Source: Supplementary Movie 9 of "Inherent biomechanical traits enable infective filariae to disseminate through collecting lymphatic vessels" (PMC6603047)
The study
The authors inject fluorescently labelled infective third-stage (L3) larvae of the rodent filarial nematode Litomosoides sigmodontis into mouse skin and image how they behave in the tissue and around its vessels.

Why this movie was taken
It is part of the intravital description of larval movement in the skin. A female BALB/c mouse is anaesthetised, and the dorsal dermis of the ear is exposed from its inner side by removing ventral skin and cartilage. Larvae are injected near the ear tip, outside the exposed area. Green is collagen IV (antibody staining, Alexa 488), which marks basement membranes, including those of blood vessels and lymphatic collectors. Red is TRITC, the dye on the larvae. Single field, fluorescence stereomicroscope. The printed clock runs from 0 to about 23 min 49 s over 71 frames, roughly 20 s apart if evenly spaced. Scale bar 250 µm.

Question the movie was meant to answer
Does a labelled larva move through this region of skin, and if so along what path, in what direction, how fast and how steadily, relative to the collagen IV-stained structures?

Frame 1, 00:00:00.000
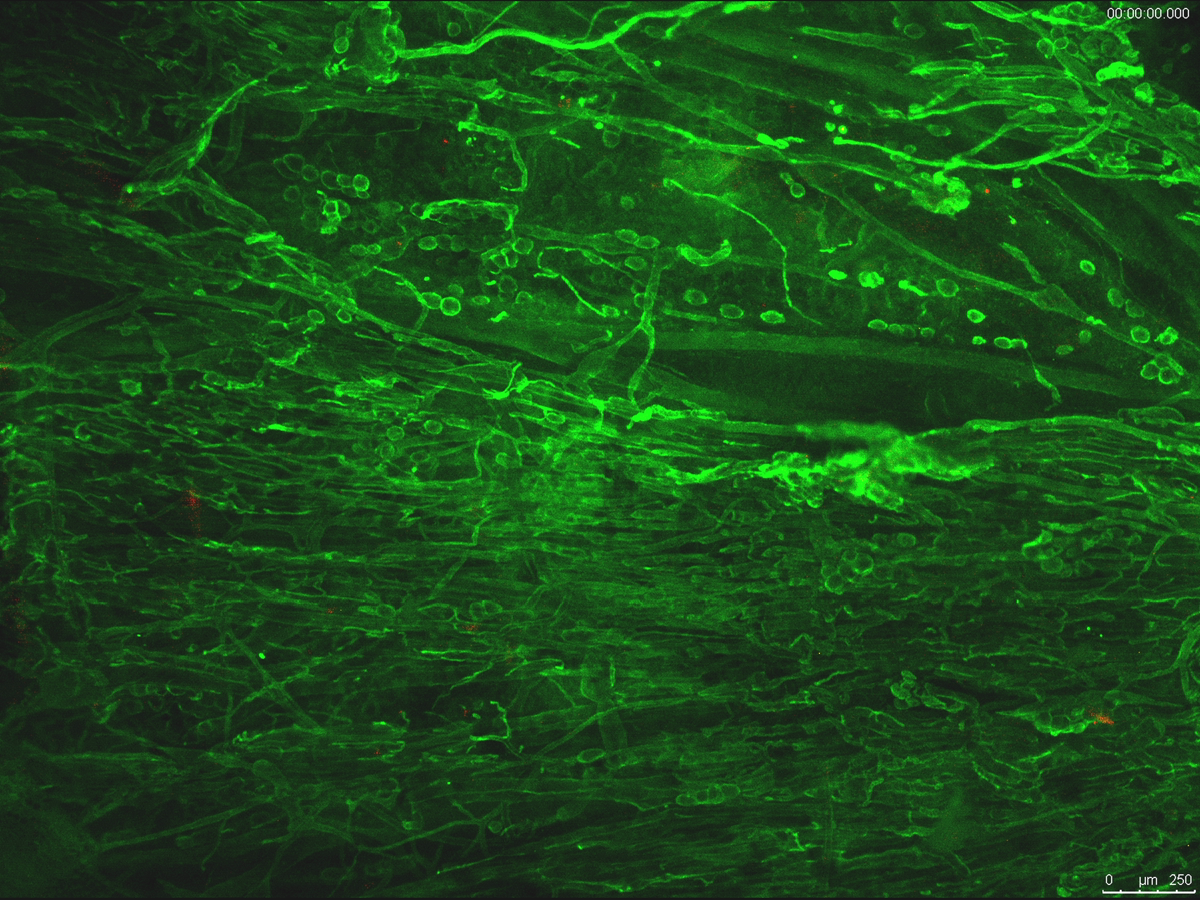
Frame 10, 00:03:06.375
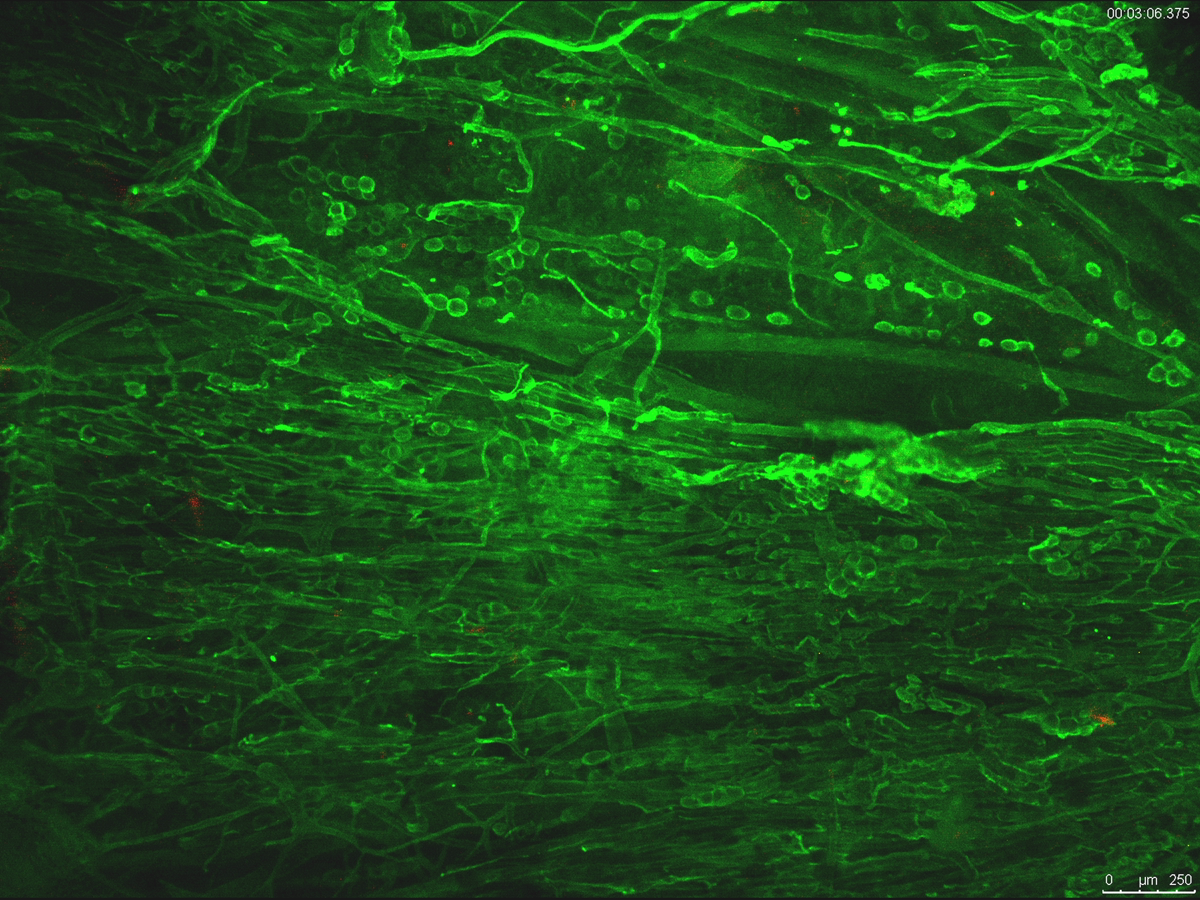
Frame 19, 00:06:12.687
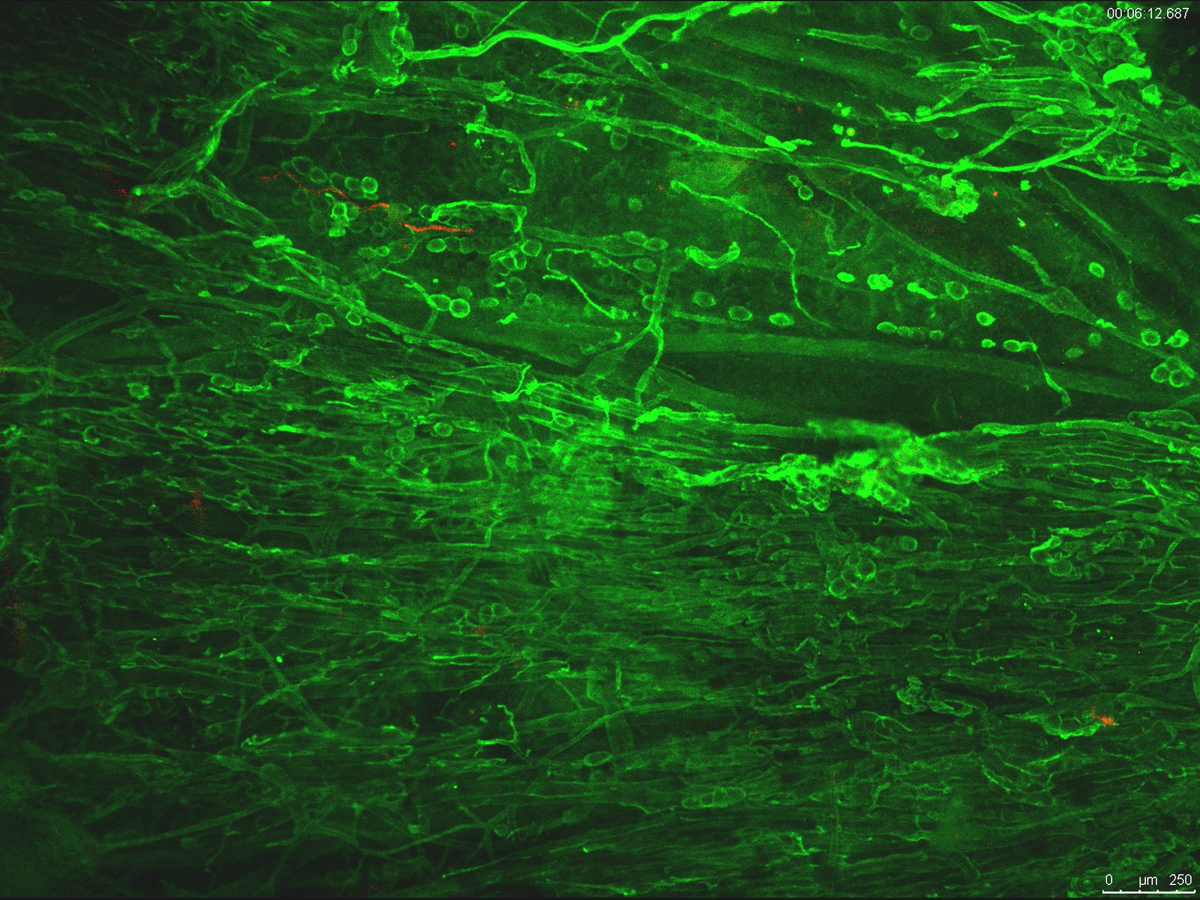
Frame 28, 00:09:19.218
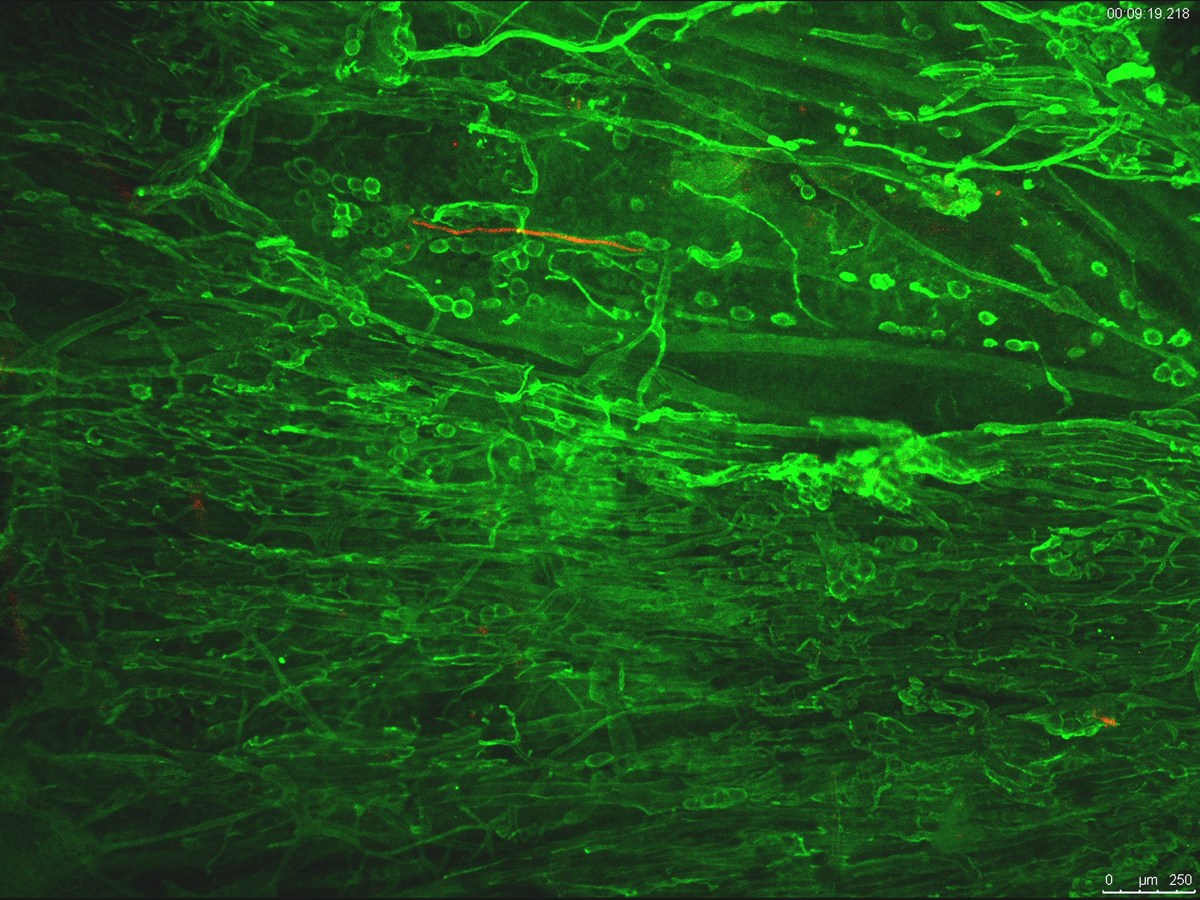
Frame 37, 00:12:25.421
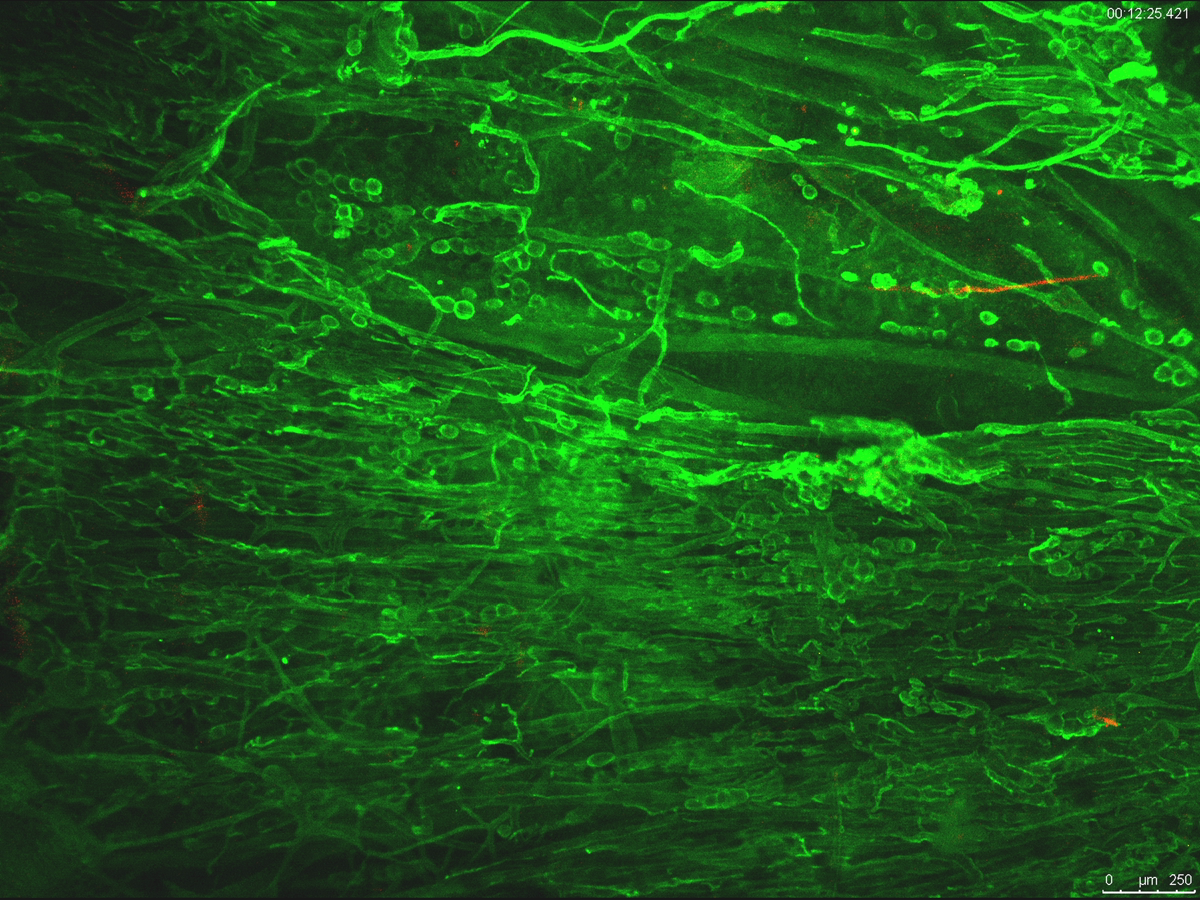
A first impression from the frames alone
A labelled body appears inside a probable valved vessel for one frame, far faster than the later crawling larva. In frame 4 a TRITC-bright body lies in the dark centre of the band. It is absent in the neighbouring even frames, and the notes have it gone by frame 5, after a compact body in line with the band in frame 3. If these are one worm, the notes' estimate is about 85 µm/s, against bursts of up to 24 µm/s for the later worm once among the fat cells. The same skin may therefore show two modes of travel: carriage or swimming in a lumen, and slow crawling through matrix. That this is one worm, and that it is in the lumen, is inference.

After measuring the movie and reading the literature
A coiled worm crosses the view, location unknown
Minutes after injection a coiled, brightly labelled body, probably a larva, shows up in one frame almost two millimetres from a smaller body in the frame before and is then gone, and the movie cannot tell whether these are one worm or whether it was inside a vessel or loose in the fluid over the skin.

The tests that would decide this finding cannot be run on this movie: there is no depth, no endothelial marker, and 20 s between frames. What remains is one possible event, seen in 2 of 71 frames of one movie.

A compact red body appears at the left in frame 3 and a wavy red body at the right in frame 4; both are absent in the frames on either side. They are well above noise. A search for isolated single-frame bodies returns these two and, as a positive control, the known larva arriving in frame 14 with a small fragment of it. If they are one worm, it moved about 1.75 mm in 20.9 s, a net 84 µm/s. That rests on a single step between bodies of different shape and brightness.

The contrast drawn by the first reader does not hold. The later worm, described as crawling through matrix, is the one the authors place inside a lymphatic collector: Fig. 2c paints that vessel along the adipocyte row and Fig. 2d plots its bursts at 731 µm/min. The dark band under the frame 4 body is not in their mask. Averaging all frames confirms two faint nested arcs about 80 µm tall beside the body, but the band is 160-215 µm wide and unidentified. The frame 3 body lies over muscle, clear of the dark strip leading from the band.

I favour, at 45%, a larva loose above the dermis. The ear is immersed, the paper reports larvae leaving into the medium, surface larvae in Movies 4 and 5 are wavy and looped, and the body is brighter than the larva in the collector, though overlapping coils could explain that.

Several results go against this. In Movie 4, 0 of 53 steps of the one surface slider exceed 14.3 µm/s, so bath movement or swimming must be assumed. The body is in focus, fits within the band beside the arcs, and casts no green shadow. Mouse lymph speeds of 53-100 µm/s, and the authors' remark on raised lymph flow after injection, keep carriage in a vessel possible. Two separate bodies (20%) would remove the speed altogether.

None of three other informative movies shows a comparable event; Movie 5 has one tiny unexplained speck. The nearest known work is the source paper itself, which describes escaped larvae in this preparation. What is left is an unlocated transit of low interest. The useful check is to identify the band in the fixed tissue the authors already imaged.

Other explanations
1. Carried or swimming in the lumen of a valved vessel, about 25%.
For: just past valve-like arcs and within their height; left-to-right like the later larva; the authors' reply notes raised lymph flow minutes after injection; 84 µm/s is within reported mouse lymph flow (53 and 100 µm/s, in PMC4932526).
Against: the authors' hand-painted collector mask omits the band. It marks the adipocyte-row vessel and a side branch meeting it near the band's left end. The band is wider than the collectors drawn there, and frame 3 is not in line within it.

2. Two separate larvae or fragments, about 20%, so no fast transit at all.
For: shapes, brightness and red totals differ (29,602 vs 81,410).
Against: the only two such unexplained bodies in 71 frames fall in consecutive frames; a common cause just after injection would explain that too.

3. Blood vein, about 5%.
For: the band resembles a large vessel with a pale strip beside it, and the arcs could be a venous valve.
Against: the paper found intravascular larvae only in lymphatics, and a sharp image is unlikely in normal venous flow.

4. Debris, splice or encoding artefact, about 5%.
Against: clock and green field are continuous, and the frame 4 body has larva-like width. Frame 3 alone could be debris.

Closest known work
PMC6603047 (opened; the source) is nearest. Same: larvae loose on exposed dermis, and a larva in a collector of this same field. Differs: the two-frame bodies are not reported in what I read. Maze larvae moved at similar speeds with and without flow, which the authors read as active movement rather than flushing; this counts against passive carriage as the usual mode. One of those speeds is printed with inconsistent units, so I do not rely on it. Left as new: only one unexplained, unlocated event.

PMC6978462 (opened in passages). Same: labelled L. sigmodontis larvae in collectors and draining nodes, similar ear preparation. Differs: no fast passive transit in the passages read.

PMC4932526 (opened in passages). Same: lymph speeds comparable to 84 µm/s, and injection-driven flow in ear lymphatics. Differs: no worms.

PMC5161388 (not opened; abstract opening only). Imaging of the inflammatory response to Brugia pahangi; not a close match.

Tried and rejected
Wall motion by patch registration (arcs, band end, collector, frame 3 site): all follow common field drift at frames 3-5, but the method did not pick up the later larva's passage either, so its null does not count for or against a lumen. Green shadowing: none under the bodies, none under the later larva, so uninformative about depth. Scan smear or repeated copies in frame 4: self-similarity peak is moderate (r = 0.60 at 18,6 px) and fits a wavy body as well as a motion composite; not decided. Movie 10 as an independent check: cropped above the band. The first cross-movie transient search returned nothing and was repeated. Speeds of larvae in Movie 5 were not measured. Five literature searches found no report of passive carriage of filarial L3 in lymph among the results listed.

